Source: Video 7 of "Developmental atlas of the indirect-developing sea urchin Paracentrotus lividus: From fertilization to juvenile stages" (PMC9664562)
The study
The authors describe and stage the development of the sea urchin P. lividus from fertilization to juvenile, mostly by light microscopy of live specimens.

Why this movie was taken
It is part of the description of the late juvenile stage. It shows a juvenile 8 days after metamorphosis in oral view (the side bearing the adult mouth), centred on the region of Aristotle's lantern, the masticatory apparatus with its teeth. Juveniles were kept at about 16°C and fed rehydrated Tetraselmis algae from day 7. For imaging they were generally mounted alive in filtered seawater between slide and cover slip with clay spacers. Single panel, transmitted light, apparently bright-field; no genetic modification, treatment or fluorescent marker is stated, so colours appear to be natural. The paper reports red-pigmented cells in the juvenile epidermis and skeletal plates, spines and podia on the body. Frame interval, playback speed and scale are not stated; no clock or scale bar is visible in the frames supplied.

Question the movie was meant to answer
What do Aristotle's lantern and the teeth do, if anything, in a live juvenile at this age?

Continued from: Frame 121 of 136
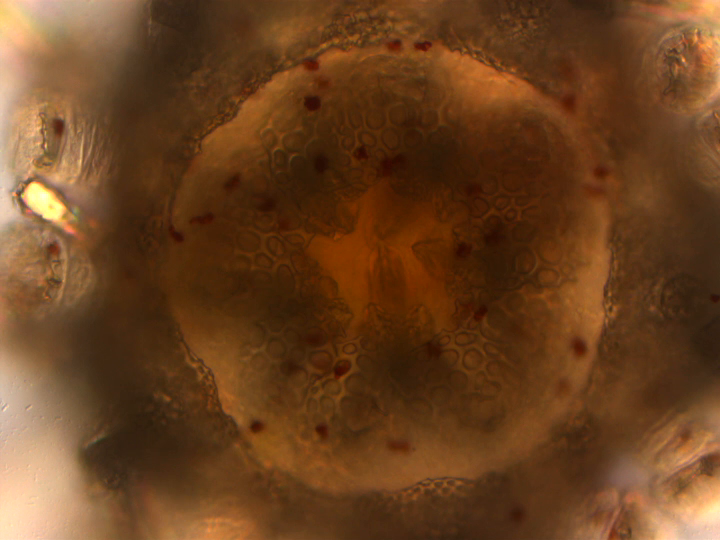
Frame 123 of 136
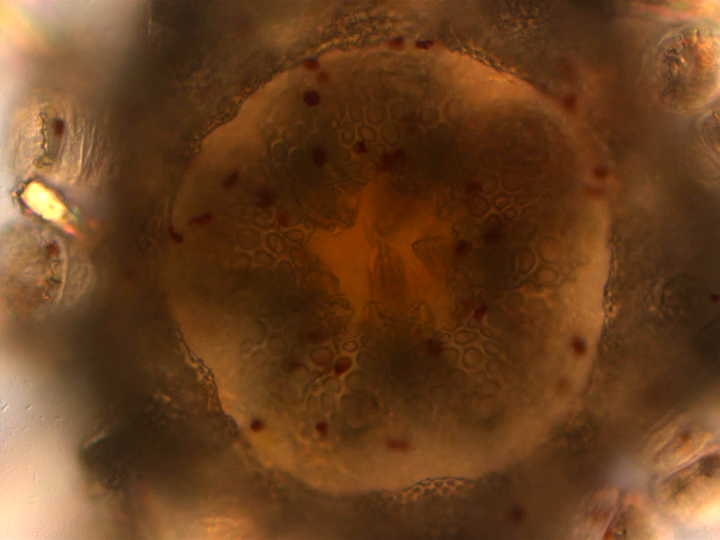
The muscle pull that abruptly drew the upper peristome toward the far end is still acting, but it is slowing and shifting more of the mouth with it. The far-end pigment cluster and the cells behind the lip opposite the wedge move further outward, mostly in the first step and then less. That lip's own edge and its corner of the star follow. This slowing would be expected as the stretched membrane resists muscle tension, though it could also be passive settling after a brief contraction.

The wedge, its pigment cell and the central folds shift a shorter distance the same way, apparently a little later. The lower lip and the two buccal plates behind it move least, and most of the test rim is almost still. The mouth therefore lengthens slightly while being carried sideways, without widening further. The lag suggests that skin moves first and drags deeper tissue, which favours a peristomial pull here over jaws spreading, although a lantern tilt is not excluded. The folds stay against the far-end tip and the wedge keeps its distance from both, so the probable teeth neither part nor close.

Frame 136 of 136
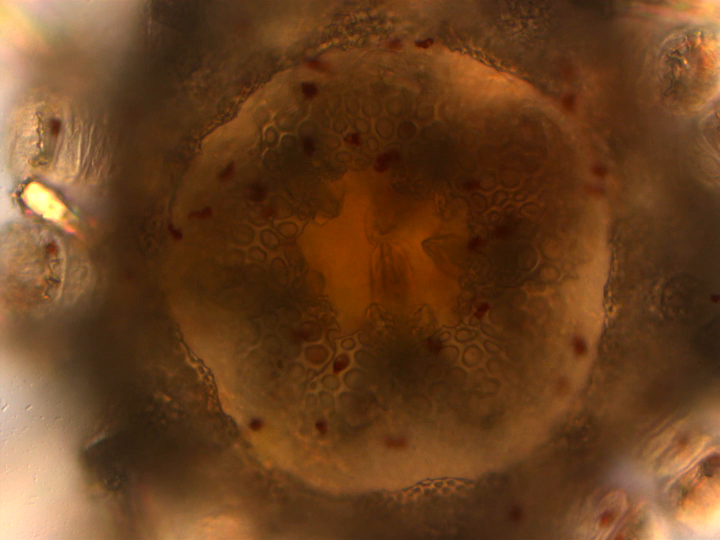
The mouth is opening on several sides as the recording ends, probably because the last upward pull on the peristome has passed into active parting of the lips. The far-end pigment cells first take another short outward step and largely hold it. The wedge, with its pigment cell, then moves steadily outward while the opposite lip retreats the other way, so the gap broadens clearly. The ridged folds stay almost in place against the far-end tip but both become sharper, while the wedge draws away from them. The lower lip and test rim move little.

Wedge and opposite lip now separate at overlapping times rather than in turn, which would suit several jaws opening under lantern muscles. Peristomial muscle drawing back the lips remains possible. Stereom pores sharpen beyond the far-end corner, so the skin there has probably tilted.

Across the movie, this juvenile's oral apparatus moves repeatedly and reversibly, closing faster than it opens. Three probable tooth tips shift against one another: two part and come together in projection, and a third swings toward and away from them. No food is taken, and neither pressing contact between teeth nor a coordinated five-tooth bite is shown.

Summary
The juvenile's mouth sits in a flexible peristomial membrane, anchored to a rigid test and stiffened by probable buccal plates of porous stereom. Three tapering bodies converge on the middle of the mouth, about a fifth of a turn apart: a wedge, a ridged set of folds and a blunter far-end tip. They are probably three of the five tooth tips; the other two are not resolved. The frame interval is unknown, so only frame numbers can be given.

The mouth went through two cycles of slow opening and faster closing. The lower lip drew back slowly while the peristome shifted sideways (frames 1–27), then swept forward as the side lips closed and the mouth moved toward the far end (28–39). The return came in steps (39–43 and 51–58), not as one simple recoil, and the mouth had lengthened again by 61. It widened by 78 and reached its greatest length near 89–93. A second lopsided constriction followed (94–103), held with a sideways shift to 107. The wedge then crept outward (107–121), the far end was pulled out (120–126), and the mouth broadened to the end (127–136).

The test margin stayed nearly still throughout, so these were movements within the animal. Changing stereom contrast suggests that plates tilted or changed depth as the skin flexed.

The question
The movie answers this partly: the oral apparatus moves at 8 days, and the probable teeth move with it and against one another. The ridged tip and the far-end tip part by a narrow gap and come together again twice (20–27, 87–93). The wedge closes to about half its distance from the ridged tip between 78 and 101–107, then moves away again by 136. In early P. lividus juveniles, protractor, retractor and interpyramidal muscles are already present, along with muscle bands around the mouth (PMC7968366), so either lantern or peristomial muscle could drive this. Pharyngeal folds could mimic tooth tips, and contact is seen only in projection. Five teeth moving together, pressing contact or food intake are not shown, so biting and feeding are not demonstrated.

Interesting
First, closing is faster than opening: the lower lip advances two to four times faster than it withdraws (28–37 and 93–101, against 1–27 and 39–61). Both closures carry the mouth toward the same end. Closing may be an active stroke and opening a slower release or a weaker pull; the shared direction may reflect a stronger muscle sector or the mounting. I am fairly sure of the speeds and direction, but not the cause. Filming several unconfined juveniles at a known frame rate, with phalloidin staining of muscle afterwards, would test this.

Second, the two opposed tips part when the lower lip is withdrawn (20–24, 87–90), not when the lips are closed. Lips and probable teeth may therefore be controlled separately, with the teeth working while the lips are drawn back. My confidence is moderate. Focal stacks, or polarized light to pick out calcite, could confirm which bodies are teeth.

Third, some pigment cells near the test margin change outline over the movie although the skin there moves little. One grows from compact to about twice as long as wide by frame 73 and stays so, another rounds up by about 103, and a third at the rim is unchanged. Larval pigment cells change shape, for example from stellate to round when exposed to bacteria (PMC5660111), and these may do likewise, but tilt or focus could explain it. My confidence is low. High-magnification time-lapse with and without actin inhibition, on muscle-relaxed juveniles, would test this.

